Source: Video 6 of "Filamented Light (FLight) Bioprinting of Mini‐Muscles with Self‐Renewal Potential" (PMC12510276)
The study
The authors print small muscle constructs from unmodified collagen and fibrinogen (ColFib) containing mouse Pax7-nGFP primary myoblasts. The printed gel has aligned microfilaments and microchannels meant to guide cells into myotubes. They injure mature constructs with cardiotoxin (CTX) and study what follows, with or without small molecules.

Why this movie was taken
It belongs to the small-molecule test after a severe injury (4 µM CTX for 4 h). It shows constructs 7 days after CTX, with no electrical stimulation. Six labelled panels: columns, left to right, are Forskolin (cAMP activator), CHIR99021 (GSK3 inhibitor, Wnt activator) and RepSox (described as promoting Notch signalling); top row low dose (2 µM), bottom row high dose (10 µM). Images appear to be plain transmitted light, with no fluorescent marker displayed. There is no untreated panel, clock or scale bar; frame interval and scale are not stated.

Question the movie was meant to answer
Is there spontaneous contraction in the injured constructs under each molecule and dose, and how do the panels compare?

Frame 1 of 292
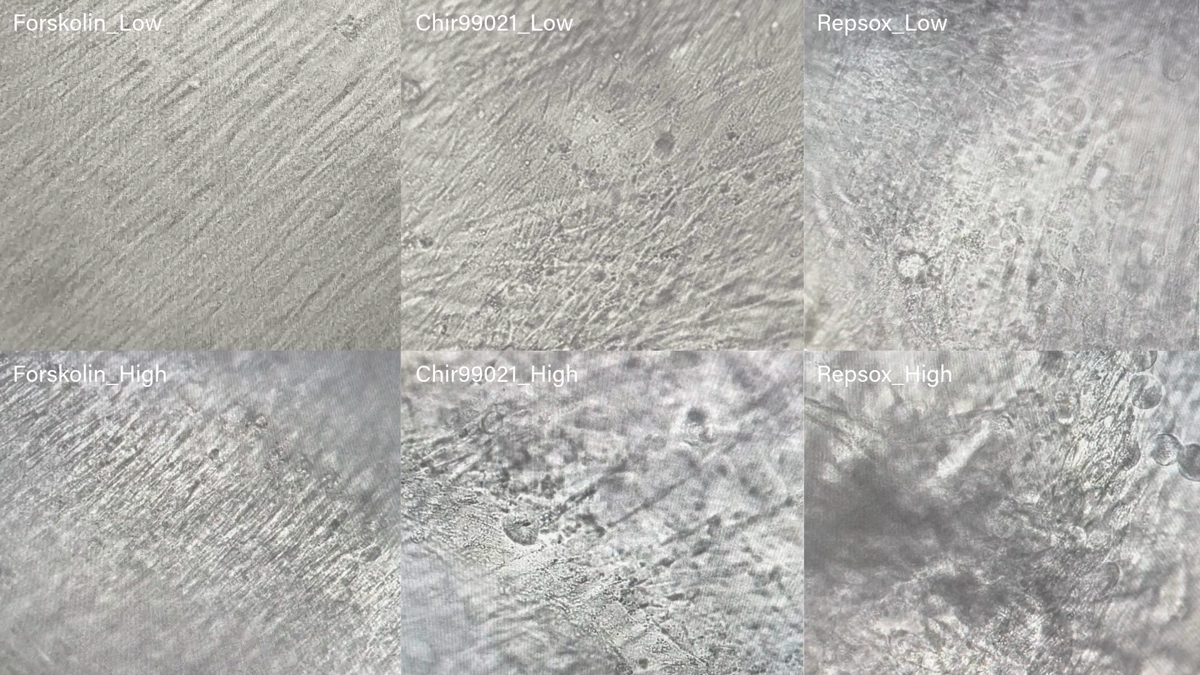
These mini-muscles, seven days after cardiotoxin, are a test of whether surviving myogenic cells can rebuild tissue that contracts on its own. Cardiotoxin disrupts the muscle membrane, and the resulting calcium overload destroys myotubes. In muscle generally, surviving Pax7-positive cells can then proliferate, differentiate and fuse, here with the ColFib microchannels to align them. A new myotube twitches without stimulation only if its membrane fires, its sarcoplasmic reticulum releases and recovers calcium, and its sarcomeres shorten. The drugs push on different steps: forskolin raises cAMP, CHIR99021 stabilises β-catenin, and RepSox, described here as promoting Notch, is best known as a TGF-β receptor inhibitor.

The constructs differ in organisation already. Both forskolin panels show dense parallel striations, consistent with aligned myotubes, although gel filaments could contribute. Low CHIR99021 holds elongated cells running in several directions among rounded bodies; at high dose, linear structures lie among granular, debris-like material. Low RepSox looks granular with few clear fibres, while high RepSox has a thick, opaque mass bordered by elongated cells and smooth spheres, possibly swollen cells or blebs. Fields and focal depths differ and there is no untreated panel, so these are not measures of repair. One still cannot show contraction; coordinated shortening and relaxation would.

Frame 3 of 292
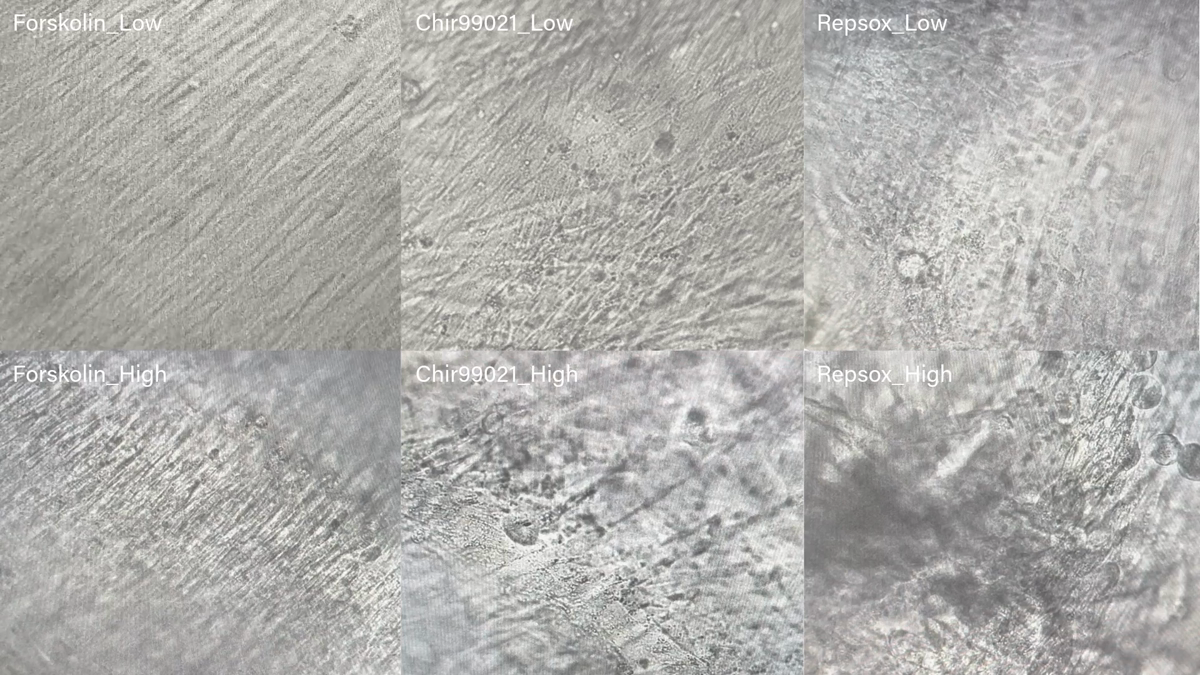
The high-RepSox construct opens in the last part of a twitch and then relaxes. In frame 1 the cells along the margin beside the spheres are displaced toward the opaque mass, and by frame 2 they have sprung back, the same way stretched gel would return tissue once crossbridges let go. Only the release is visible here, so the pull itself is inferred. The shift is well under 1% of the field width, small enough to pass for image noise in a single pair of frames, but it is shared by the whole stretch of margin, whereas noise would vary from place to place.

No other construct moves recognisably over this interval. The aligned striations in both forskolin panels and the elongated cells under CHIR99021 keep their positions and spacing, with no shortening along their long axis. This brief quiet does not show that their myotubes are unable to contract: spontaneously active myotubes rest between discharges while the sarcoplasmic reticulum holds calcium, and three frames with no stated interval may cover less than one cycle.

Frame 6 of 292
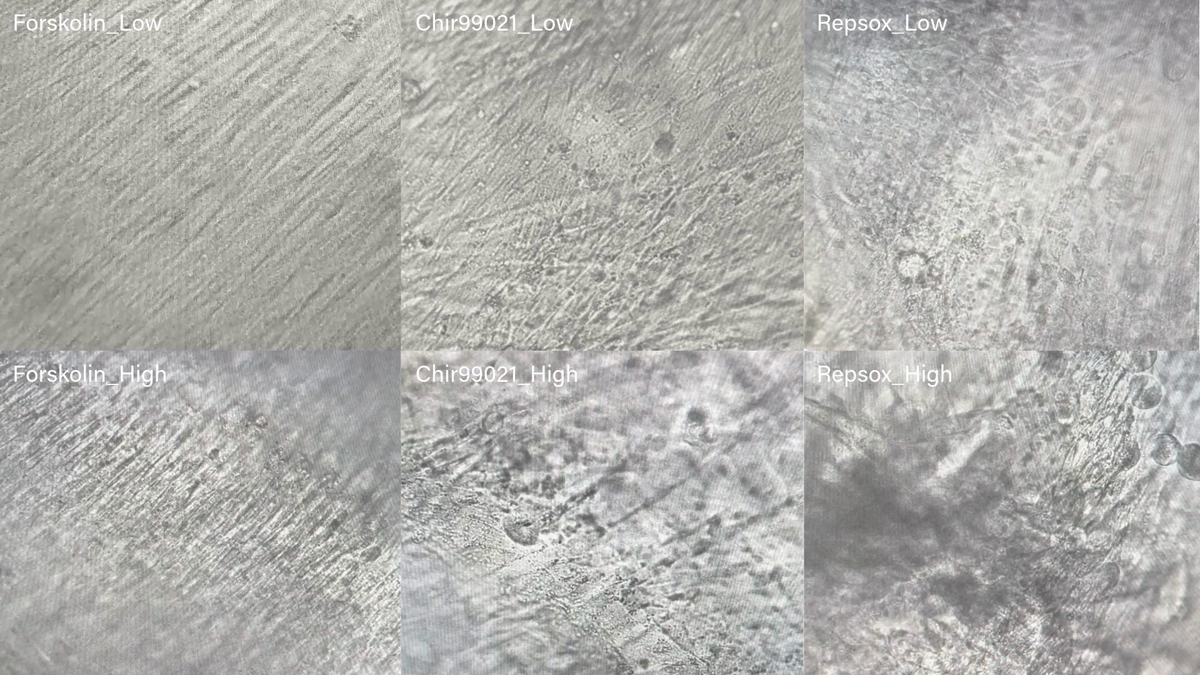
A patch of the low-RepSox construct twitches, peaking at frame 4, and is back at rest by frame 6. Cells between the granular areas are drawn along their long axis and return, while the large round body nearby stays put. Myotubes there probably fire, release calcium and shorten, with the passive gel and granular material around them barely following. The movement is tiny, about a thousandth of the field width, so it is easy to miss beside video noise; one event cannot yet show whether it is rhythmic. In high RepSox, tissue along one edge of the opaque mass also shifts briefly near frame 4, while the margin beside the spheres rests.

The other constructs remain mechanically quiet. In high forskolin, the rounded bodies at the edge of the striated tissue keep their spacing from the adjacent striations, and under low CHIR99021 the round cells stay fixed among the elongated ones. That quiet would fit myotubes between discharges, fibres that are not yet excitable, or surviving cells that have not fused. Weak force could also be hidden if the collagen-fibrin gel holds a fibre nearly isometric, because transmitted light shows movement, not calcium or tension.

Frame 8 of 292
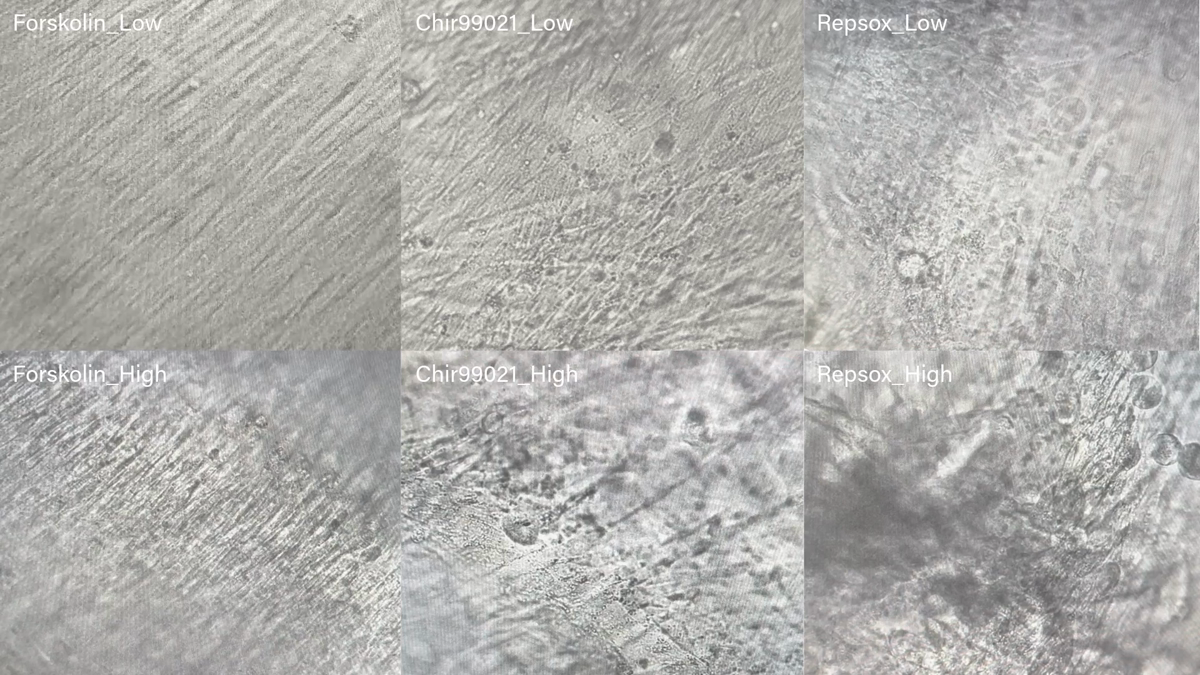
The constructs are mechanically quiet here, and none of the six shows a shortening-relaxation cycle. The low-RepSox patch that moved near frame 4 is at rest, so this is a pause between discharges there. High RepSox has the largest frame-to-frame difference, but the spheres at the tissue edge, the elongated cells beside them and the pale, rod-like structure in the opaque mass keep essentially the same positions. Any displacement there is about as small as the flicker, so I would not call it the start of a twitch. The forskolin striations and the cells in both CHIR99021 panels also hold their spacing.

The high-RepSox edge can report force that is otherwise hidden. If myotubes within or behind the opaque mass contract, they should tug the attached cells and perhaps the spheres through the shared matrix. For the forskolin and CHIR99021 tissue, the quiet still fits either a pause or an absence of active fibres, so three frames do not rank the drugs or doses.

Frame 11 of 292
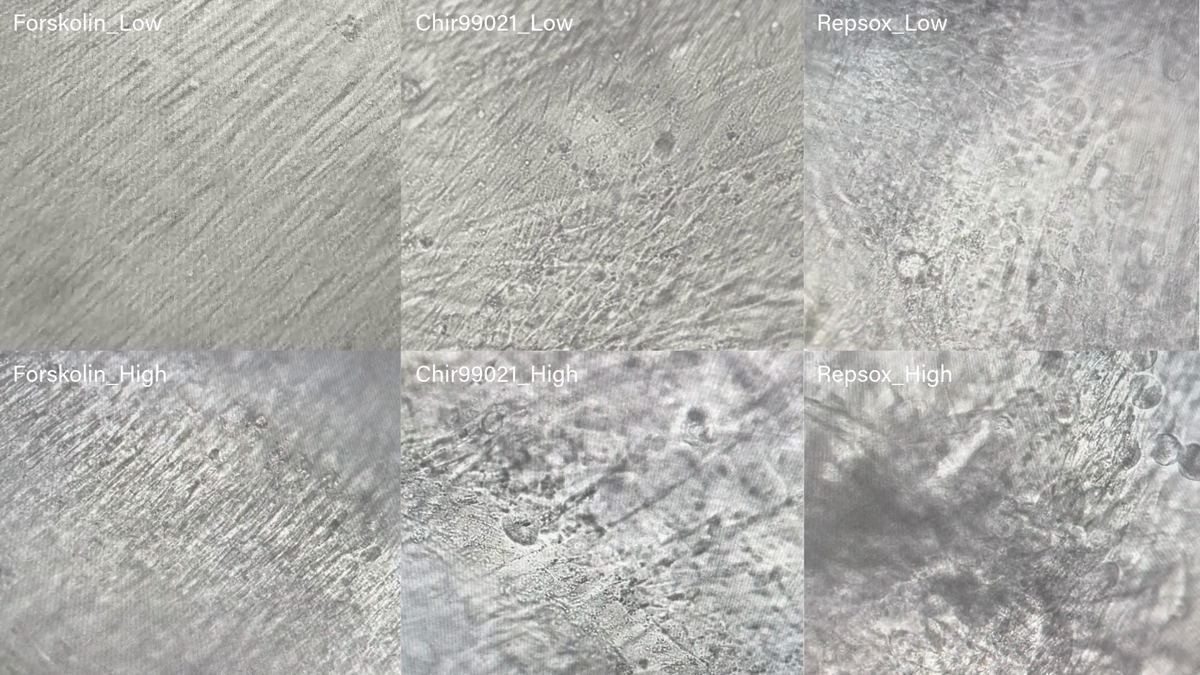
The high-RepSox tissue contracts: around frame 10 two separate regions twitch together, and frame 11 catches them relaxing. The elongated cells of the margin are pulled toward the opaque mass and the paired spheres outside follow them. On the far side, the streaked tissue fanning into the mass moves toward the rod-like structure, while tissue at the rod's tip moves the opposite way. Two ends drawing together is what a shortening fibre between them would do. The rod itself and much of the dark mass hardly move, so contraction is local and carried outward through the cells and gel. Movement takes one to two frames to peak and slightly longer to return, and the tissue is back by frame 12 or 13.

One simultaneous beat in two places could mean a shared trigger or coincidence. Low RepSox is still at rest here, between twitches. The striations under forskolin and the cells under low CHIR99021 hold their spacing; they may be between discharges or lack working excitation-contraction coupling, which transmitted light cannot separate.

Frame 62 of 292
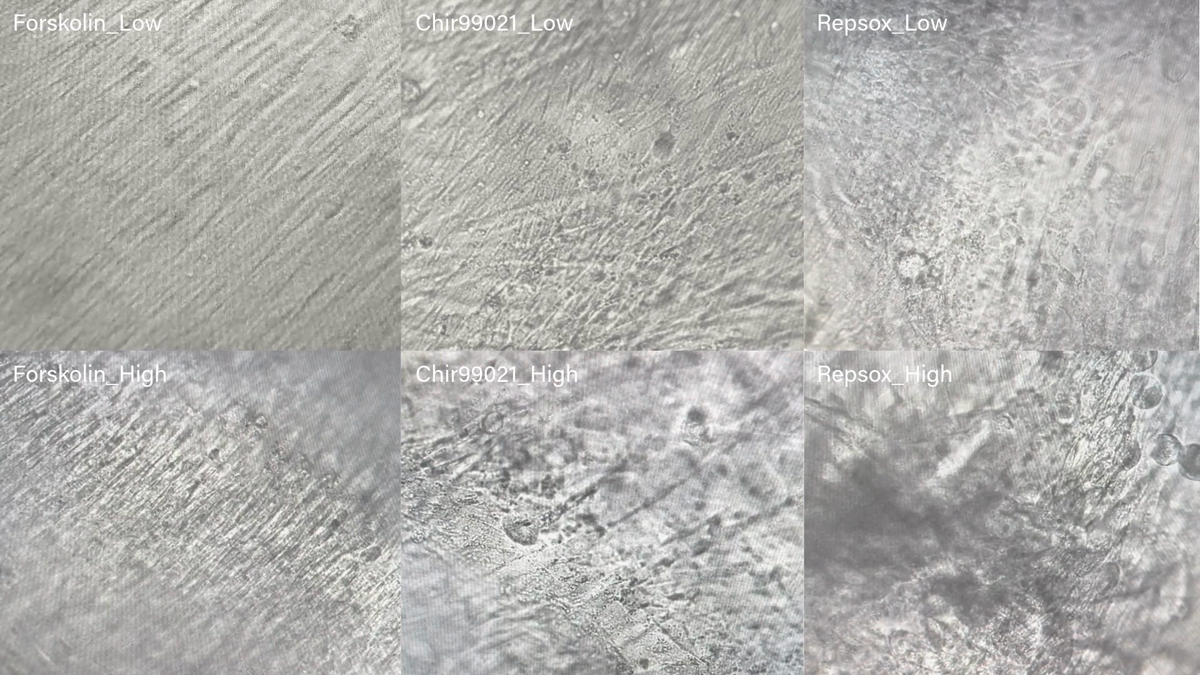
Both RepSox constructs are now beating repeatedly. In high RepSox the margin beside the spheres twitches five times, about every 10 frames, and frame 62 shows it recoiling from the last beat. The fanned tissue across the opaque mass twitches four times at longer, less even intervals, so although the two fired together near frame 10 they drift out of step. Granular tissue along another edge of the mass moves faster still, about every six frames. Different rhythms within one field suggest several groups of myotubes, each with its own trigger, rather than one electrically coupled sheet. The low-RepSox patch twitches seven times, about every eight frames, with far smaller excursions.

Each site returns to its resting position, as expected if the sarcoplasmic reticulum recovers calcium between beats and the gel recoils, so there is no contracture or net compaction. The striations under forskolin and the cells under low CHIR99021 show no comparable pull and return. In high CHIR99021 a granular band trembles as one piece every three to four frames until about frame 26, then settles. It has no distinct twitch and rest, and shaking of the culture is at least as likely as contraction.

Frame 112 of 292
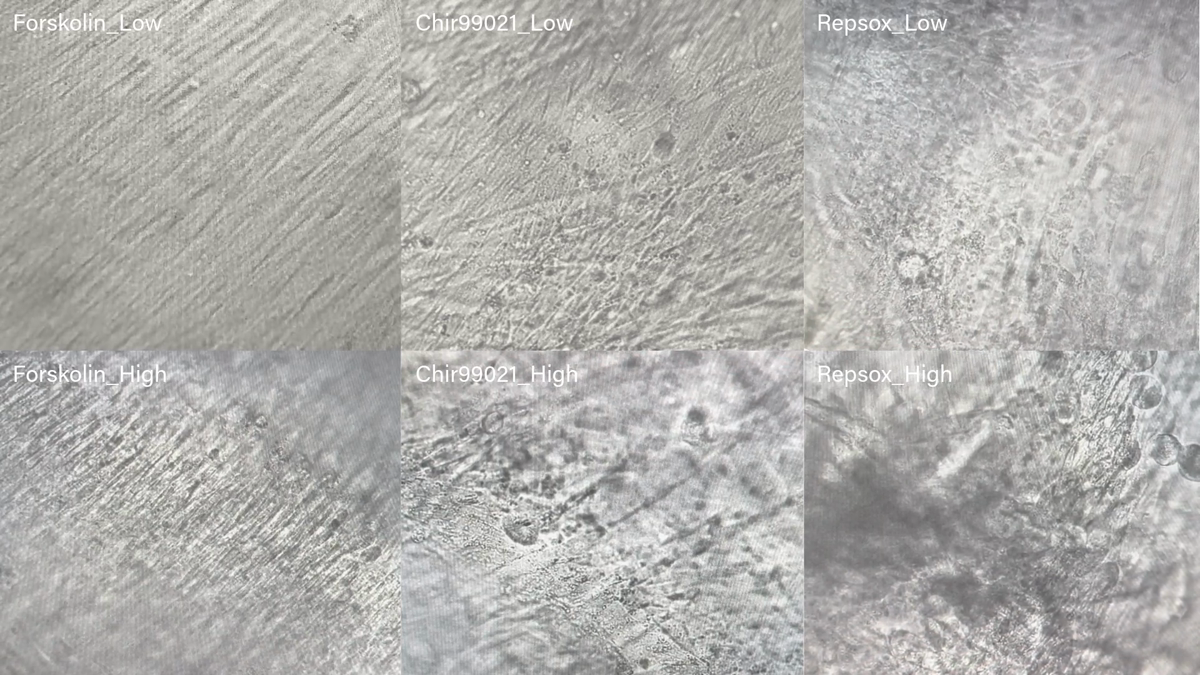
High RepSox keeps a steady rhythm, and frame 112 falls early in the relaxation of a margin twitch that peaked one frame before. The margin beats five times here and the fanned tissue four times, lagging by one to three frames. The excursions stay similar in size, so the active myotubes are refilling their calcium stores and regaining excitability within one cycle, without visible fatigue. Low RepSox also continues, with six small twitches of the same patch, still about eight frames apart.

The forskolin striations stay aligned yet mechanically silent, a reminder that alignment does not establish excitation-contraction coupling. The granular material in high CHIR99021 also persists. In injured muscle in vivo, macrophages clear dead fibres and support myoblast fusion [PMC8197762]; these constructs were seeded with myoblasts, so debris probably lingers here, although transmitted light cannot tell dead material from living cells. Granular low-RepSox tissue nevertheless surrounds a beating patch, so such debris need not prevent nearby myotubes from working. The contrast so far is between RepSox and the two other molecules, in one field each.

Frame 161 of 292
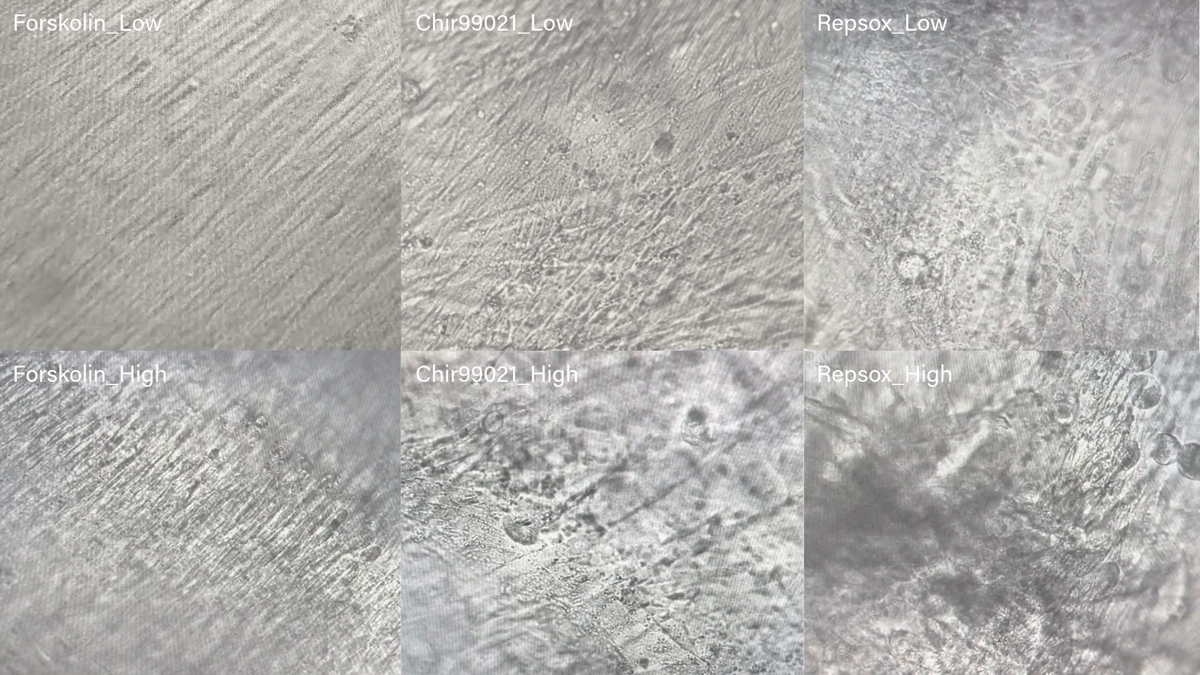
Independent groups of fibres drive the high-RepSox tissue, and frame 161 shows this directly: the fanned tissue is at the peak of a twitch while the margin beside the spheres is at rest. Over the interval the fan beats five times and the margin four, and their beats fall mostly in different frames. When the fan pulls, it and the tissue at the rod's tip approach each other by roughly 1% of the distance between them, so the contracting fibres probably span that gap above the opaque mass. When the margin pulls instead, the fan and rod barely move and the paired spheres follow the margin. Force therefore fades across the gel before it can drag the other group along.

Low RepSox continues its small local twitches, six in this interval, confined to the same patch. The forskolin striations and the cells under low CHIR99021 stay in register. No construct shows new fibre formation, lasting shortening or detachment, which would be too slow to expect here if the beats are ordinary myotube twitches. One field per condition cannot credit the beating to the drug.

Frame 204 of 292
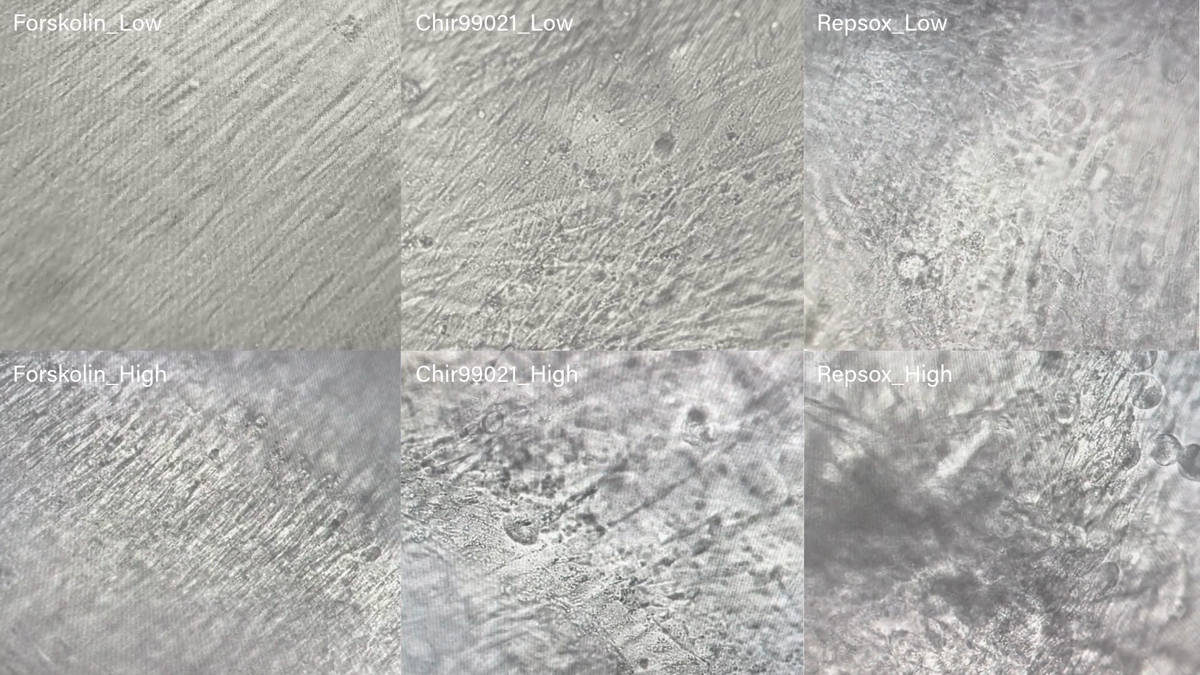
The two groups in high RepSox come back into step, and both twitch together near frame 203, so frame 204 catches them relaxing. The margin beats five times and the fan four; from about frame 183 they peak within a frame of each other. Two free-running oscillators with slightly different rates would pass through phase like this, but weak pulling through the gel, or electrical contact, could also hold them together for a few beats. Low RepSox gives five more small twitches from its usual patch.

In other work, blocking TGF-β signalling increases myoblast fusion [PMC7854756], although some receptor inhibitors reduce it [PMC12321840]. If RepSox acts that way here, it could leave more or larger myotubes able to fire unaided, but fusion cannot be judged in this movie. In high CHIR99021 the granular band trembles again, as one piece every three to four frames until about frame 190, and neighbouring tissue hardly follows. A fainter tremble along the same axis runs through high RepSox, so I favour shaking over contraction, without being able to exclude fibres outside the field. The forskolin striations remain still.

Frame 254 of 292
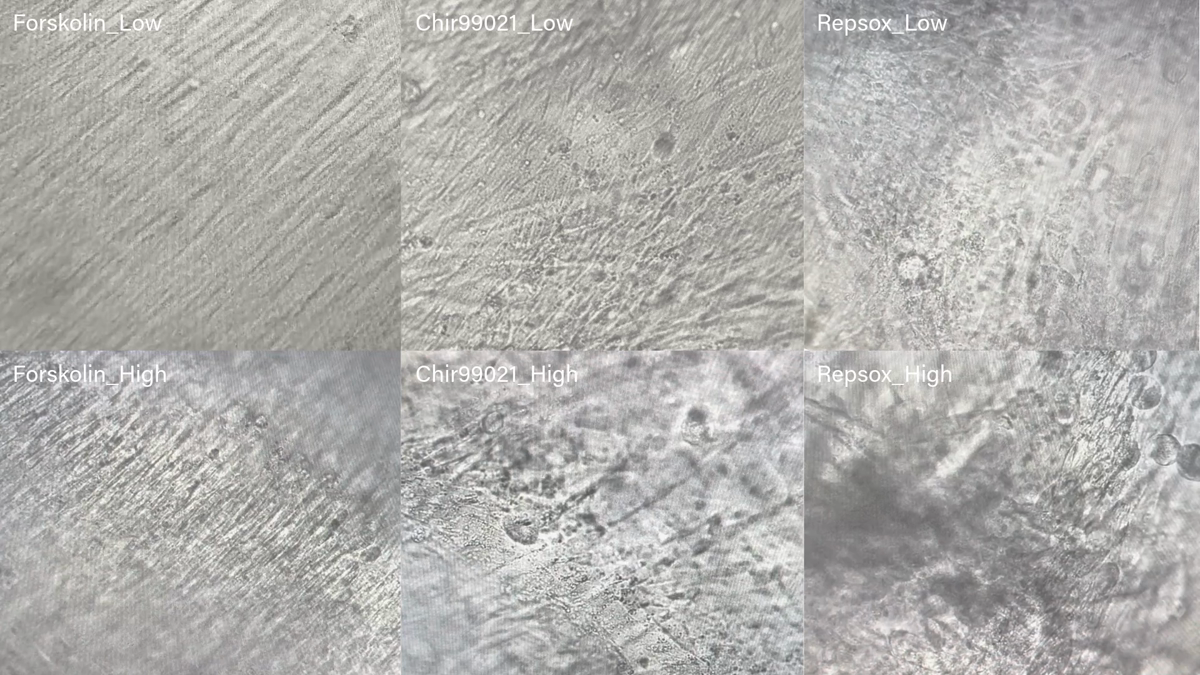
High RepSox continues to beat, with four twitches in the margin and four in the fanned tissue. The two stay within a frame of each other until about frame 236, then begin to separate. Frame 254 falls just before the next margin beat, with the tissue still near rest. The low-RepSox patch twitches six times and keeps its rhythm while its whole field drifts slowly, so the twitching is separate from the drift.

These constructs were seeded with myoblasts and no nerve supply is described, so the beats probably start in the myotubes themselves. In other cultures, contracting rat myotubes generate spontaneous action potentials without nerve [PMC5095645]. Forskolin-raised cAMP can influence channels and calcium handling, yet no twitch appears in either forskolin panel. That quiet cannot distinguish unexcitable fibres from firing too weak to move the gel. The granular band in high CHIR99021 goes through another bout of rapid trembling and quietens near frame 250. It has neither the sharp pull nor the slower return seen in the RepSox tissue, so I would not count it as beating.

